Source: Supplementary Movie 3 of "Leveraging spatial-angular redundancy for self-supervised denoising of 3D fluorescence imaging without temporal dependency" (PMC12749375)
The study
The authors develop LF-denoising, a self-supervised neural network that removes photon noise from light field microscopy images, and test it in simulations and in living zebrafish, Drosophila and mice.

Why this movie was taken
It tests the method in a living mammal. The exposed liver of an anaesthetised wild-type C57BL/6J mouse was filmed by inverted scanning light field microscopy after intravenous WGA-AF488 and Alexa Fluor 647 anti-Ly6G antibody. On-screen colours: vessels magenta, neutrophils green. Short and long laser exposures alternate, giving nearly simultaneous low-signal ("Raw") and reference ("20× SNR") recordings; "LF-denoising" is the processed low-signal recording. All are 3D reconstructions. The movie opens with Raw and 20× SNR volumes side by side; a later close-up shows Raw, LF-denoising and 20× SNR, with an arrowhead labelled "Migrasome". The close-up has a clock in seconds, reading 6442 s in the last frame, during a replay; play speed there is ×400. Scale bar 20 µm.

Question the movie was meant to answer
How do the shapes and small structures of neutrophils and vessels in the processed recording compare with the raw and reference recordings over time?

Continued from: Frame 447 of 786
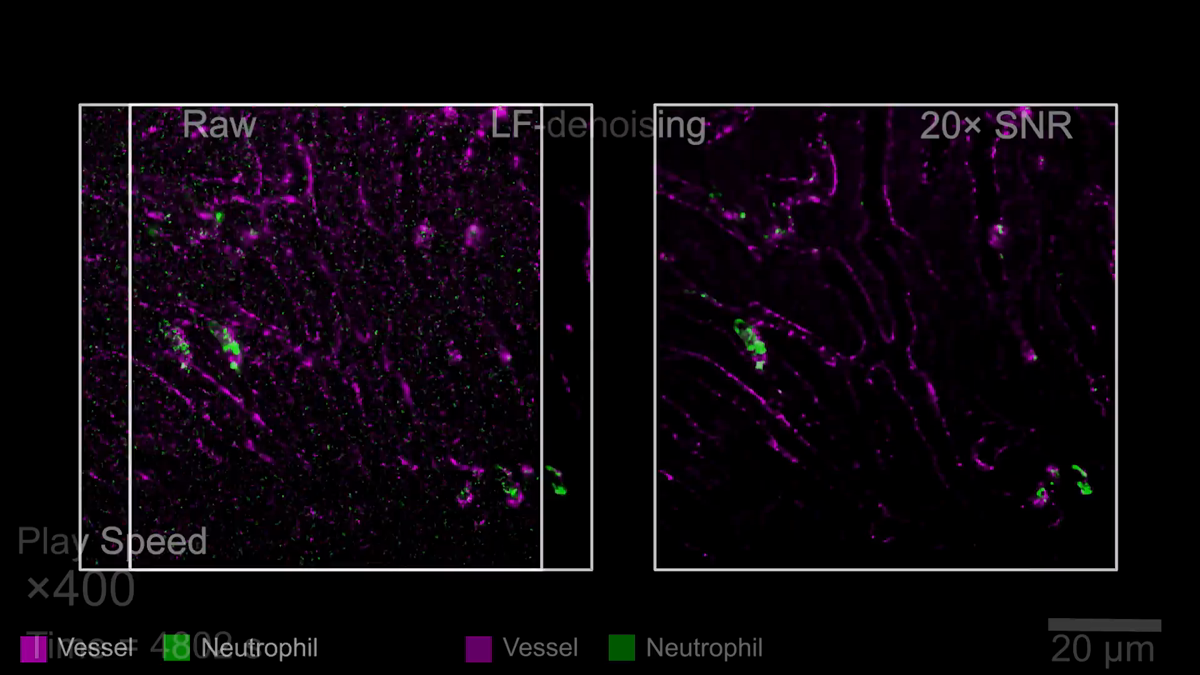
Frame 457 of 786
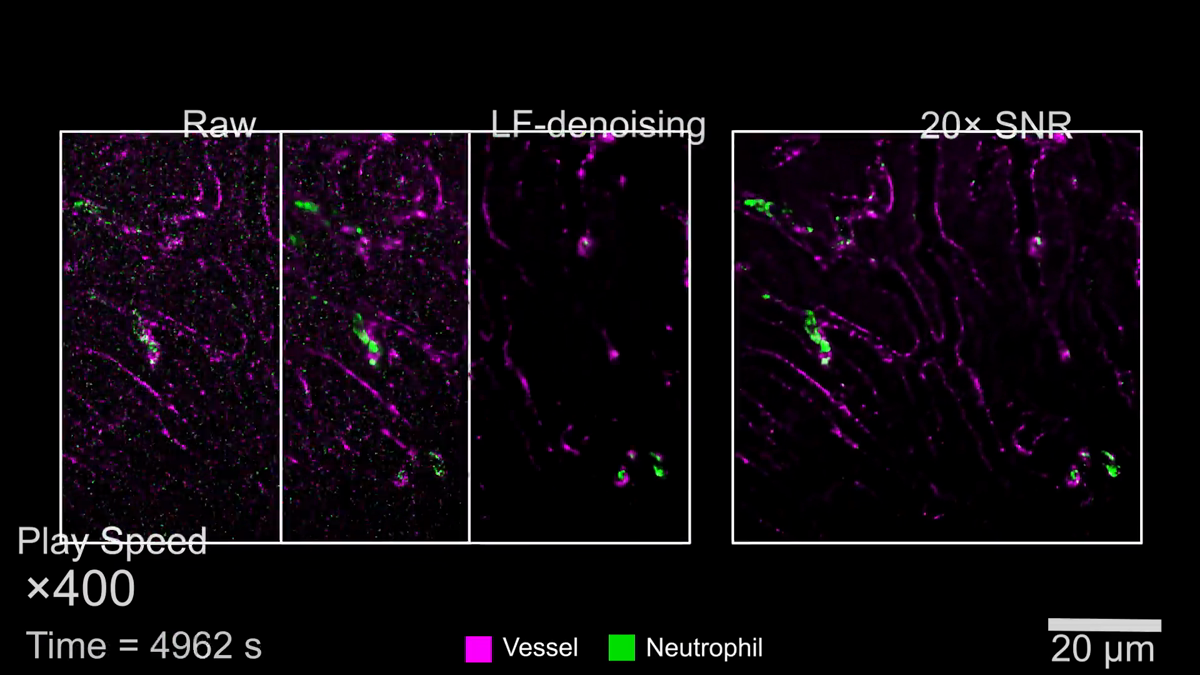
A neutrophil is now clearly migrating through the sinusoids. It is barely visible at the volume's border at 4902 s; by 4962 s its front lies about 15 µm farther along the vessel, roughly 6 µm of that after 4922 s, while the vessel walls stay put (lengths by the opening volume's scale). That is far slower than free blood flow and fits fast adhesive crawling, probably by integrin-based attachment and actin-driven extension. Small Ly6G-positive spots lie ahead along the same course and barely move. Because they precede this cell, it cannot have left them on this pass; another neutrophil might have.

The neutrophil at the former WGA clump starts to unfold. Its looped front opens and straightens into a narrow finger, so the whole column lengthens by about 5 µm, while its doubly labelled end holds position. This suggests a body pushing a protrusion out from an anchored rear. One of two spots beyond it is lost, by merging, drifting out of view or fading. The far-corner cell changes from a hook to two patches, perhaps still one cell.

Overlapping views still prevent a fair test of denoising.

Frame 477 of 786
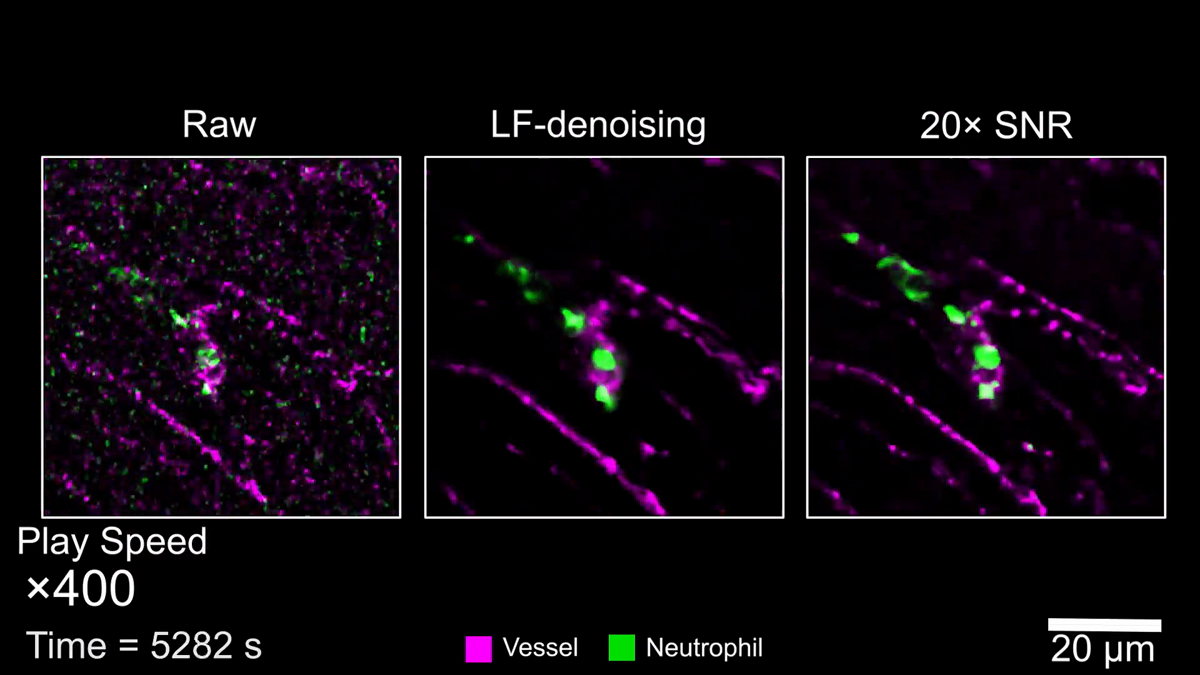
The neutrophil beside the WGA-rich clump stretches along the sinusoid and pulls free of part of its own rear. The main extension comes early: between about 4962 and 5062 s its front pushes roughly 10 µm toward a small stationary Ly6G spot. The front then draws back several micrometres by 5142 s and pushes out again by 5222 s. Meanwhile the column parts from the two bright lumps in the clump; their broad bridge thins after 4962 s and is gone by about 5100 s. That leaves a hollow front, a bright mass that narrows into a compact piece, and the lumps, which stay put. At 5262–5282 s the front dims and thins. Cycles of actin-driven protrusion and retraction against a firmly adhering rear would explain this, although a second neutrophil leaving the first could look alike. WGA surrounds the lumps, so they may be a retained uropod or membrane held by a Kupffer cell.

The small spot was there before this front approached, so this extension did not deposit it. The neutrophil that had entered from the border crawls on until about 5062 s, then stalls before leaving the magnified view.

Now that the views no longer overlap, denoising recovers every main piece that Raw blurs into noise, but breaks the front outline that stays curved and continuous in the reference. Lengths here use the close-up's bar, which makes the same vessels about a quarter longer than the opening bar does.

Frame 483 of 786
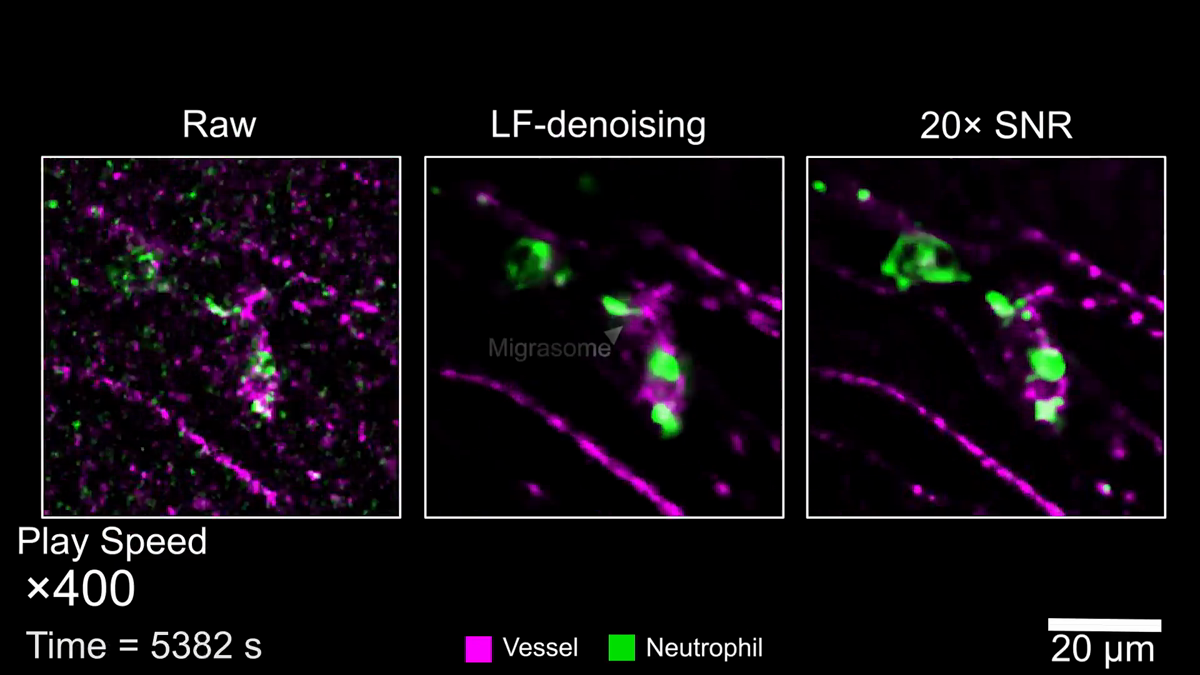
The leading part of the neutrophil gathers into a cell-sized body and separates from Ly6G-positive material that stays behind at the WGA-rich clump. In the reference, its thin curved outline widens by 5302 s, closes into a ring by 5342 s and becomes angular, with a tapered rear, by 5382 s. Allowing for continuing magnification, the compact middle piece and two lumps hold position. Actomyosin contraction drawing membrane into the body while adhesions retain the rear is plausible, so the earlier thinning was probably temporary or a change of depth rather than loss of the front.

By 5302 s a clear gap lies between the taper and the middle piece, which had been touching at 5222 s and only faintly joined after that. This order favours a cell shedding its tail over two cells that merely lay together, though a fibre too thin to detect could still link them. The emerging "Migrasome" arrowhead points beside this piece. Ahead, one small spot becomes two: one holds position while the other moves away, perhaps another neutrophil's membrane.

Denoising recovers the ring from Raw but rounds off its projections, separates its taper and weakens the two outer spots.

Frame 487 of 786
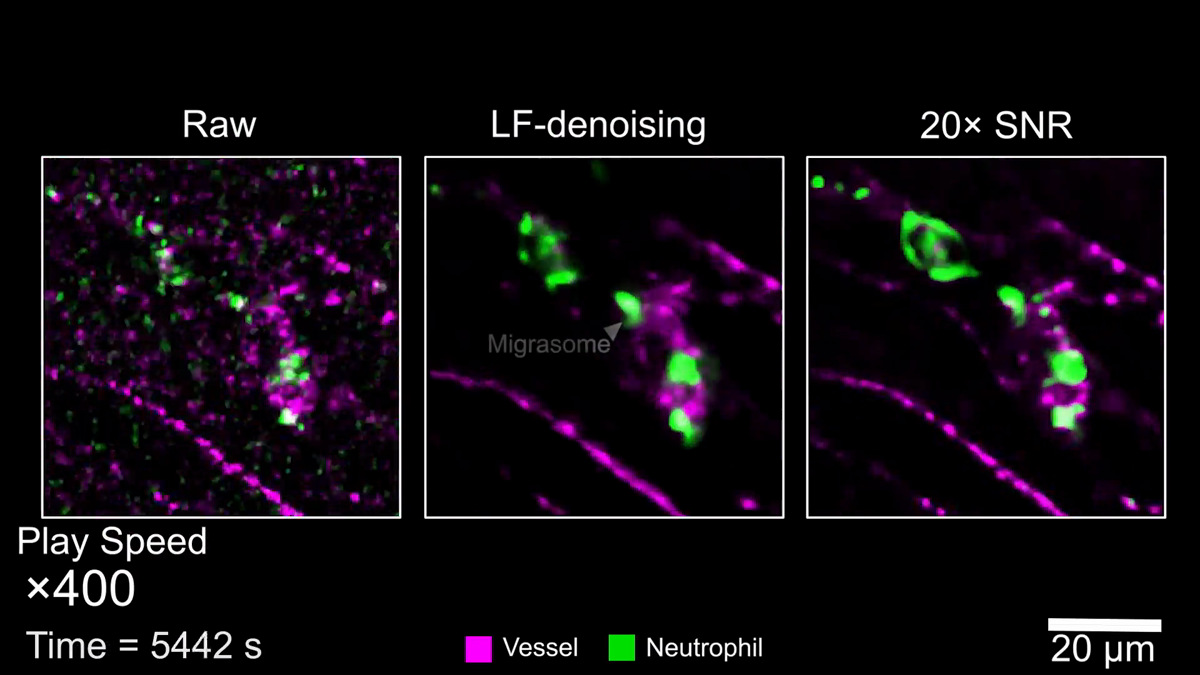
The neutrophil draws in its side projections and realigns along the sinusoid. In the reference, its angular outline becomes blockier by 5402 s, then by 5442 s a smooth, hollow oval pointing toward the spots ahead. Its rear keeps a taper toward the compact piece. This fits actomyosin retraction of old protrusions while the front extends along the vessel or is shaped by its walls.

The compact piece, now clearly the one the "Migrasome" arrowhead marks, stays beside the WGA-rich clump. It becomes shorter and steeper in the denoised recording, with a subtler change in the reference, as if a slackened membrane remnant were recoiling. The gap to the cell persists, which fits detached residue, but neither tether nor release is seen.

Ahead, a faint third Ly6G spot emerges between two that hold their spacing, perhaps beads along a thin fibre left by another neutrophil.

Denoising keeps the cell's elongation but breaks its rim into patches brightest at both ends, which is not evidence of Ly6G polarisation, and nearly loses the spots.

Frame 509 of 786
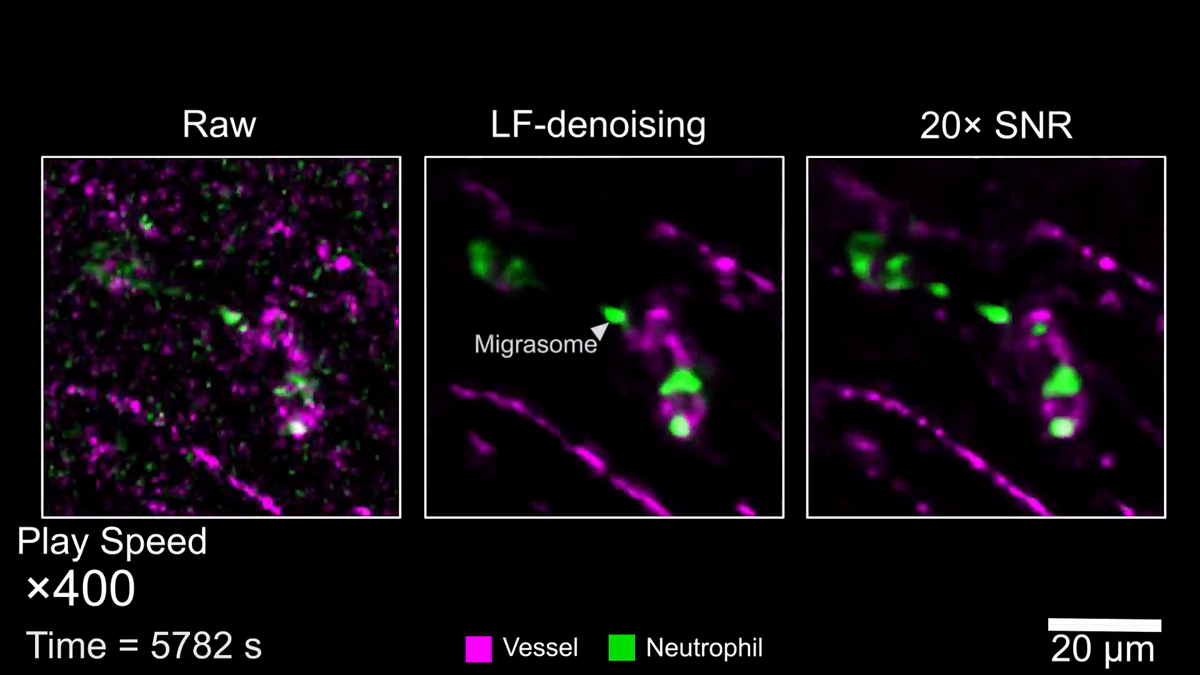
The neutrophil crawls away from the arrowed Ly6G-positive remnant, moving about 9 µm, a little over half its own length, in 340 s. It becomes blunt by 5502 s, then pushes out a leading extension by 5542 s on a course diverging from the spots ahead. Its body follows, drawing out a tapered rear at 5602–5662 s. Actin-driven protrusion with actomyosin contraction behind would produce this cycle.

The tip of the rear taper swells into a small Ly6G spot that is left isolated between 5702 and 5742 s, and it stays there at 5782 s as the cell moves on. A retraction fibre breaking into beads could leave it. The arrowed remnant becomes a compact rod aimed at the cell and shifts about 2 µm toward it, mostly before 5660 s, when the vessel walls are still steady. That is consistent with a migrasome pulled on a tether too thin to resolve.

Late in the interval the neutrophil dims, the spots ahead vanish and the vessel walls themselves start to slide by 1–2 µm, so the tissue is probably shifting in depth as well. The cell's patchiness now also appears in the reference, but need not mean fragmentation. Denoising preserves the arrowed remnant and shows the small spot while it touches the cell, but loses it by 5782 s.

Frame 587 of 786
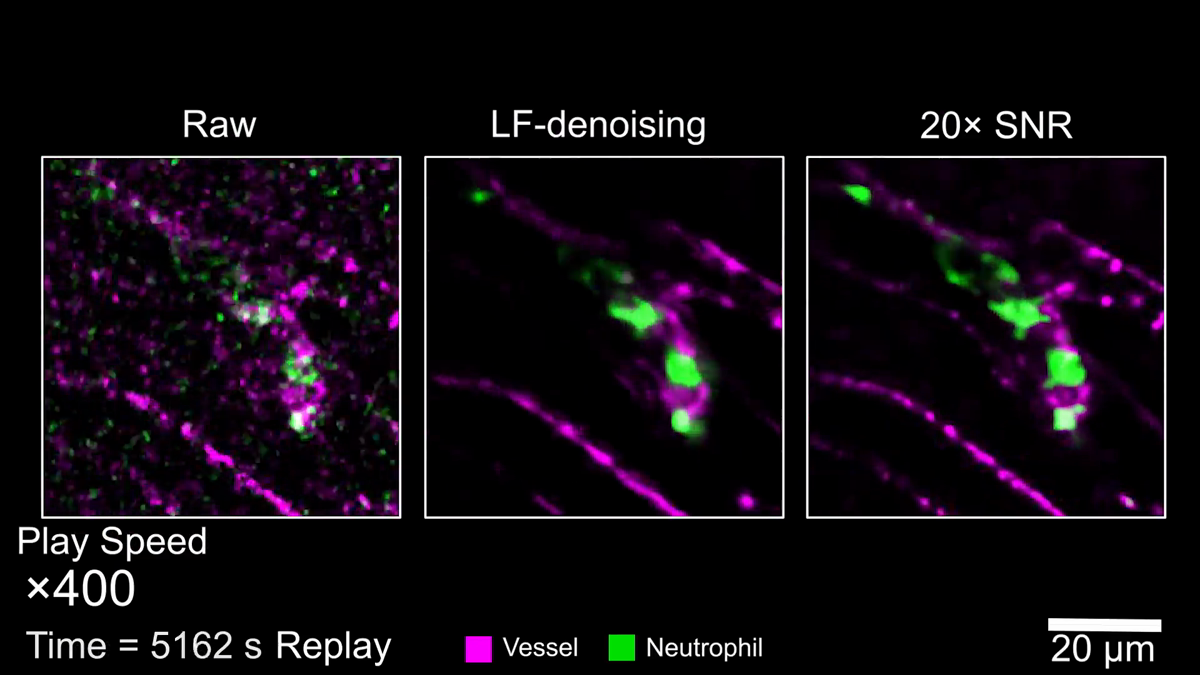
The arrowed Ly6G-positive remnant outlasts the neutrophil's advance, staying beside the WGA-rich clump until 6422 s. In the reference its rod has shortened to a round body by about 6000 s, when it lies farthest from the clump, and by 6202 s it is back beside it. Membrane might recoil like this after losing tension on a tether, though no tether or fibre is resolved. At about 3–4 µm once blurred, it is large for a migrasome, 0.5–3 µm in other work (PMC9786993).

The whole tissue dims and slides by about 3 µm between roughly 5800 and 6020 s and has largely recovered by about 6200 s, supporting a depth shift over membrane loss. The neutrophil's front is still extended at 6042 s, but by 6102 s the cell is compact and several micrometres nearer the remnant; one cell drawing back in is the simplest reading. By 6422 s a larger Ly6G-positive body with a trailing piece fills the volume's edge, so another neutrophil may have arrived.

The replay then returns to earlier time. At constant magnification, the neutrophil column covers the remnant's later site at 4942 s. By 5062 s its front has advanced roughly 15 µm, and at 5162 s a bright, jagged mass lies at that site, still joined to the cell. This strengthens a neutrophil origin for the remnant. Denoising keeps that mass but nearly loses the hollow front.

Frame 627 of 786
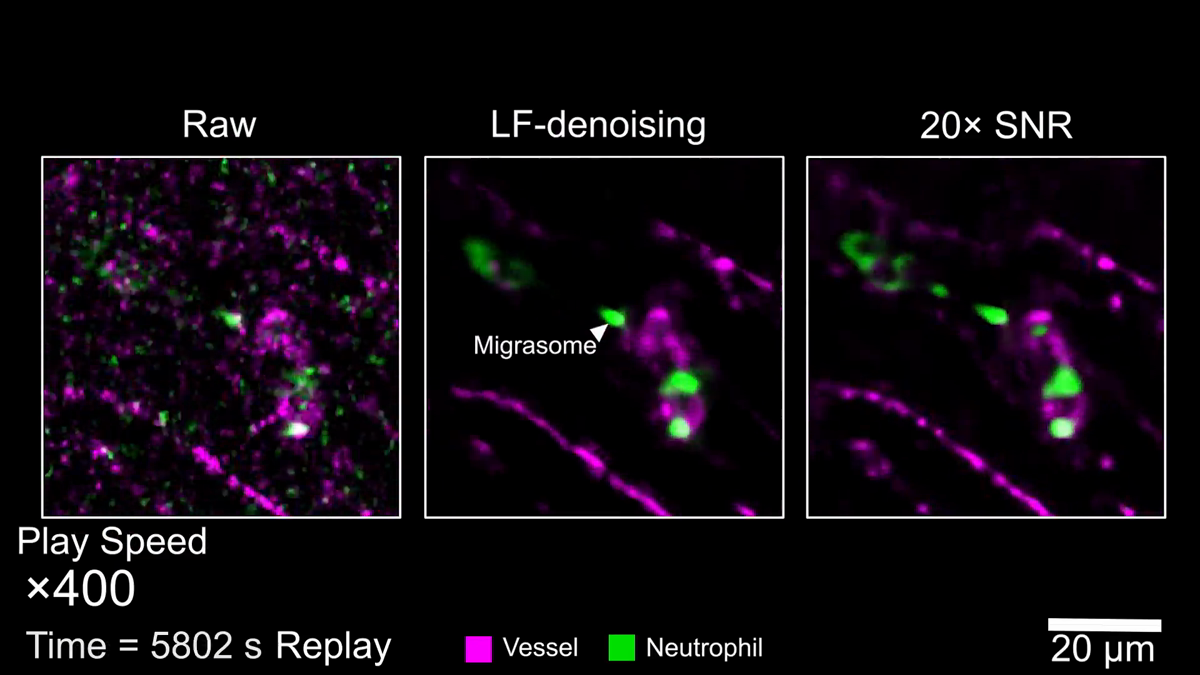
At constant magnification, the replay shows the arrowed Ly6G-positive remnant following the departing neutrophil a short way. It separates from the cell between about 5262 and 5302 s, then shifts about 3 µm toward the cell by 5642 s, while the vessel walls move by less than 0.5 µm and the lumps at the WGA-rich clump and one tiny Ly6G spot beside them stay behind. Its total shift relative to the lumps is 3–4 µm by 5802 s. The neutrophil crawls about 12 µm from 5262 s, pulling ahead all the while. A compliant retraction fibre, too thin to resolve, could stretch and drag the remnant; flow or slow membrane recoil could also contribute.

After about 5740 s the vessel walls and lumps begin to slide together, so movement later than this mixes tissue drift with real displacement. At 5702 s a small Ly6G bead almost touches the neutrophil's rear, and by 5802 s it is left isolated, in line between cell and remnant. That strengthens the beading-fibre idea over chance exposure of an older spot, although a depth shift still dims the cell.

Denoising follows the remnant here but loses the bead once it separates, so the evidence for a connection rests on the reference.

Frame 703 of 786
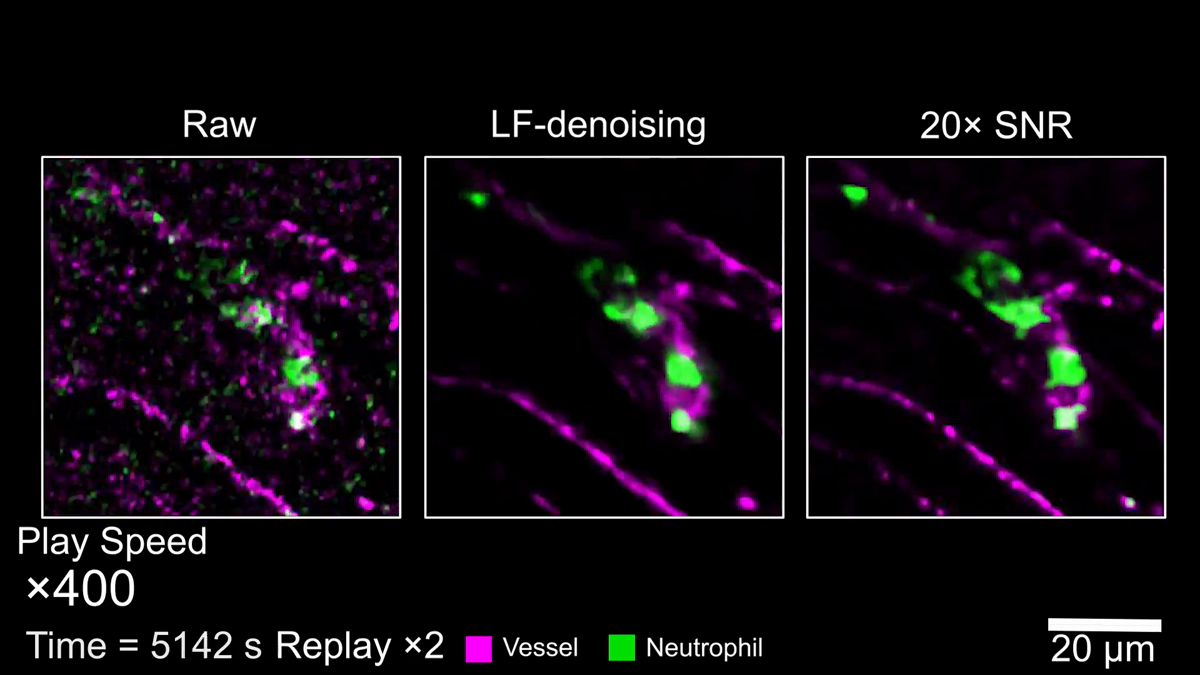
The Ly6G-positive remnant springs back. It is already round by 6022 s, when it lies farthest out, about 5 µm toward the cell relative to the clump's lumps. Between about 6062 and 6182 s it returns 3–4 µm toward the WGA-rich clump, undoing most of its earlier shift, then stays there while the lumps persist. The vessel walls also slide by up to 3 µm and back over a longer time, so drift adds to the apparent movement but does not explain the quick return. The isolated bead has faded and does not reappear when brightness recovers. Within the same two minutes the neutrophil draws in its front and lies several micrometres nearer the remnant. A retraction fibre that snapped or slackened would explain the recoil, but no fibre is resolved.

From 6382 to 6422 s, Ly6G-positive material at the volume's edge expands markedly while the inner elongated piece keeps its remnant-facing end in place. This favours a second neutrophil arriving over one cell re-extending.

At 6002–6022 s the reference keeps the remnant bright but the denoised recording almost loses it, recovering it by 6062 s; Raw is weakest at this time too.

The second replay again shows the neutrophil column over the clump stretch out from about 4940 s and part from the lumps by about 5100 s. At 5142 s the remnant's site is occupied by a jagged mass joined to the neutrophil's hollow front, supporting its origin from that cell.

